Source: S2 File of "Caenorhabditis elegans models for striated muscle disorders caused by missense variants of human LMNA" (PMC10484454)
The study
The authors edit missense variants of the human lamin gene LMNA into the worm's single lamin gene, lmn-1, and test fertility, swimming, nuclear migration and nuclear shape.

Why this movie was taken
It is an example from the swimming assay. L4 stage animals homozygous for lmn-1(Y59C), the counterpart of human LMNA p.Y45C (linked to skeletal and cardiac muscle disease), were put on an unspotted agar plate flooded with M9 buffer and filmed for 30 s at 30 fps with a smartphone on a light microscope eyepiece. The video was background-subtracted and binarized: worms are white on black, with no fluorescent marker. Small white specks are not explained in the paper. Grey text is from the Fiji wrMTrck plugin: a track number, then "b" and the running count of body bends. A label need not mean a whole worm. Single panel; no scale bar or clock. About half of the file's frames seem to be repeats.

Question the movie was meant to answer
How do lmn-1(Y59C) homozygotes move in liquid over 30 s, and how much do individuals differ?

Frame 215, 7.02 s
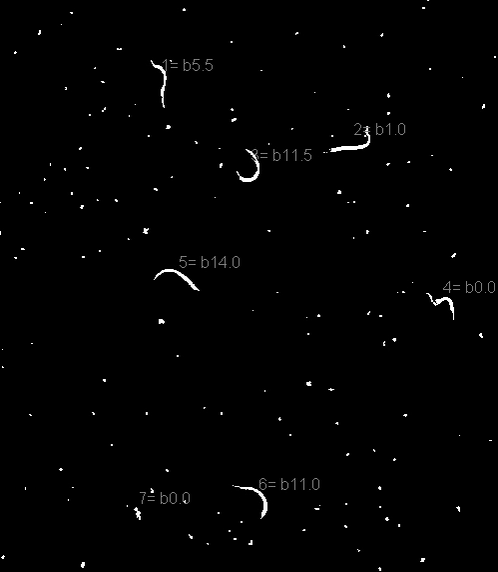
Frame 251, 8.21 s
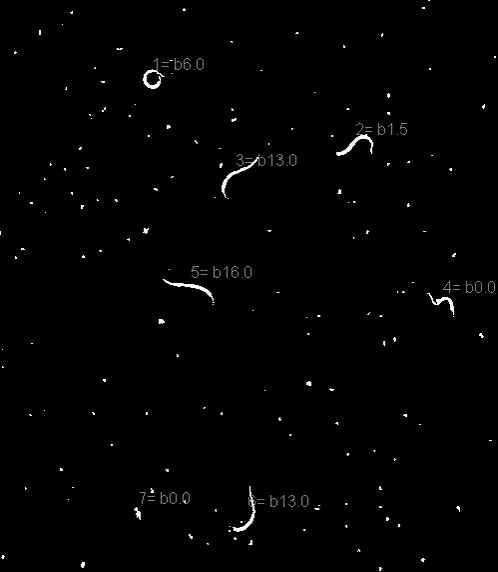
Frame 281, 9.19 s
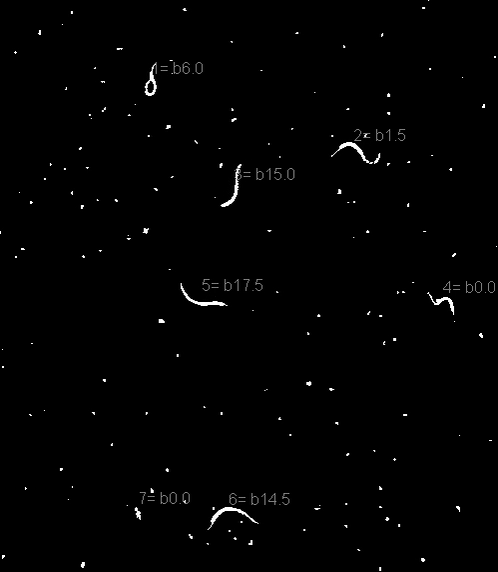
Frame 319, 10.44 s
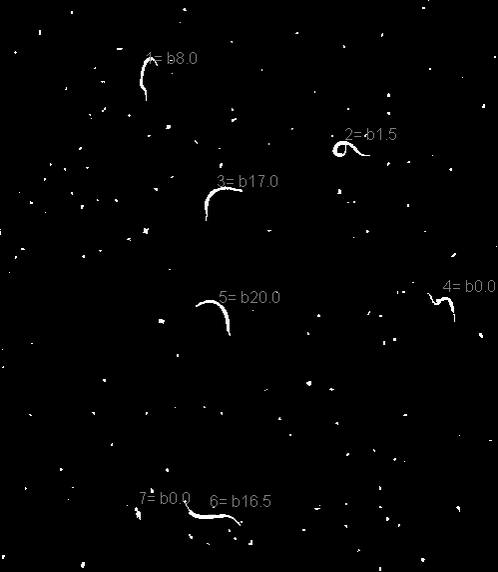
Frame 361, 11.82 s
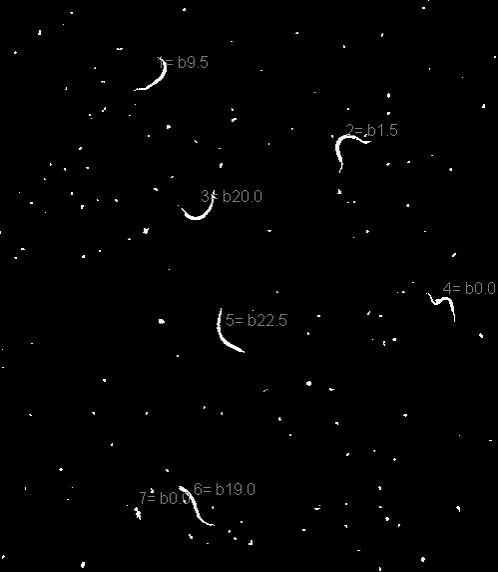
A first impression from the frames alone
Each good swimmer seems to coil toward the same body side every time. Traced from the thinner end (probably the tail) to the blunter end (probably the head), worm 6 curls with the same handedness at 5.97 s, in the C at 16.35 s that leads into its coil, at 21.40 s and at 24.85 s. Worm 5 appears to do the same at 12.83, 16.28-16.35 and 25.70 s. The notes read coils as turns but never compare their side. In wild type, omega turns are biased ventrally, so repeated same-sided coils would fit a preserved turning programme better than random failures to relax. A fixed muscle or motor asymmetry in each animal would look the same. Head identity comes from silhouette taper, several events are judged from single frames, and the dorsal and ventral sides cannot be told apart here.

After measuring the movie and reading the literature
Swimming mutant worms coil to one body side
In three lamin-mutant worms swimming in liquid, 22 of 23 very deep bends went to the same side of the given worm while ordinary strokes stayed nearly balanced; worms of another lamin mutant do the same, and the wild-type movie points the same way but is too small to prove it.

The deciding test, which side is the belly, cannot be run on these silhouettes. What can be shown is that deep coils repeat on one side of a given worm.

A worm thrashing in liquid bends alternately toward its back and its belly, and now and then winds into a deep hook or ring. The first reader thought that in two lamin-mutant worms these coils always went the same way, judging from single frames. I traced each midline through all kept frames and found the head by two independent signs, the thicker end and the end where the body wave starts. For worms 3, 5 and 6 these agreed in all twelve windows. Of 23 bends deeper than 200 degrees, 22 went to that worm's own side: 13 of 13, 4 of 4 and 5 of 6. Neighbouring coils are not independent, so I also counted separate bouts: 11 of 12 (p=0.025), falling to 9 of 10 (p=0.083) with a stricter gap. Worms 1 and 2, poorly tracked, do not support it.

Ordinary strokes of the three worms are nearly balanced, although each has a mean lean of 16-23 degrees to the coil side; removing it leaves 17 against 3. Across thirteen reliable worms, 113 of 126 deep bends and 48 of 54 separate bouts fall on the worm's own side. When the side was set in the first half of each track and tested in the second, it held for 55 of 67 deep bends but not for shallower ones (36 of 76 at 160-200 degrees), so an earlier impression of a gradual rise is withdrawn.

R64P mutants repeat it strongly (24 of 26 bouts). Wild type leans the same way (28 of 34 bends), but its bouts do not reach significance (8 of 11) and one wild-type worm is even. A lamin effect is therefore unlikely but not firmly excluded. The image side differs between worms, as expected if they lie on either flank.

Heading changes more after deep bends than after ordinary ones in 12 of 13 worms, clearly in some and slightly in others. That fits turns. The likely cause is the ventrally biased turning known from crawling L4 animals (PMC5030097), deepened by tyramine in escape (PMC3614513). Ventral is inferred. A fixed asymmetry peculiar to each animal, acting only in deep contraction, remains possible; random failure to relax does not fit.

The source paper counts bends per second and does not mention coils or their side. CeleST scores curling and asymmetry in swimming separately. An older study on turns of swimming worms could not be opened. This is a real, largely expected, new case of a known behaviour; a vulval marker in swimming wild type would settle it.

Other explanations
Fixed muscle or motor asymmetry of each animal, expressed only in deep contraction (about 20%): predicts the same repetition. Weakly against: ordinary bends near-symmetric in the main worms, and most animals show it. Not excluded without a ventral marker.
Lamin-mutant effect (about 5%): wild type leans the same way by raw count, but its separate bouts are not significant (8 of 11), so this is not firmly excluded.
Random failure to relax (about 3%): predicts both sides; against, 48 of 54 separate bouts.
Simple posture offset (about 4%): real offsets exist, and 4 of 13 worms have clearly asymmetric ordinary bends (wild type 5; R64P 1 and 8; R64P 3 borderline). Against: 102 of 114 after offset removal, and no bias at 80-200 deg in split halves.
Tracking or label artefact (about 3%): head swaps would scramble sides; wave direction and taper agree; overlay checked.

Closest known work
Nearest: PMC5030097 (passages opened): L4 N2 on agar; large coils are ventrally biased in two classes, omega and delta. Same: one-sided large bends, stage. Differs: crawling, no lamin mutants.
PMC3614513 (passages opened): tyramine through SER-2 deepens the ventral omega turn of the touch escape. Same: deep one-sided turn. Differs: touch escape response; no swimming hit in the passages searched.
PMC4102393 CeleST (passages opened): scores curling and per-stroke asymmetry in swimming; takes absolute asymmetry because animals randomly favour left or right to the camera. Differs: the side of successive curls is not compared in the passages read.
PMC12593005 (passages opened): most swimmers stay on one flank; about 30% of N2 flip. Does not test coil side.
PMC10939432 (passages opened): swimming postures; no coil side in passages read.
Srivastava 2009 on turning of swimming worms appears only in a reference list; search did not return it. It may already contain this.
Left as new: same-sided deep coils in liquid, and in lmn-1(Y59C) and lmn-1(R64P).

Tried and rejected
First tracking by end continuity alone lost head identity in closed coils (worm 1; many wild-type and L535P tracks), so a taper-plus-continuity path was used and worms kept only if wave direction agreed in at least 90% of windows. All 34 tracks with at least 20 bends, unreliable ones included, still give 319 of 409 (248 expected). L535P tracks 7 and 9 passed the automatic flag but taper disagreed with wave direction, so they were left out; K331Q worm 3 (0/2) just missed it.
Rejected after testing: a bias that grows gradually with depth vanished in the split-half test below 200 deg. 'Wild type shows it too' as a firm claim was withdrawn: 8 of 11 bouts. 'All worms turn to the same camera side' (3 of 3 in the main movie) fails overall, 5 vs 7.
Cannot be run: ventral marker, roll detection.

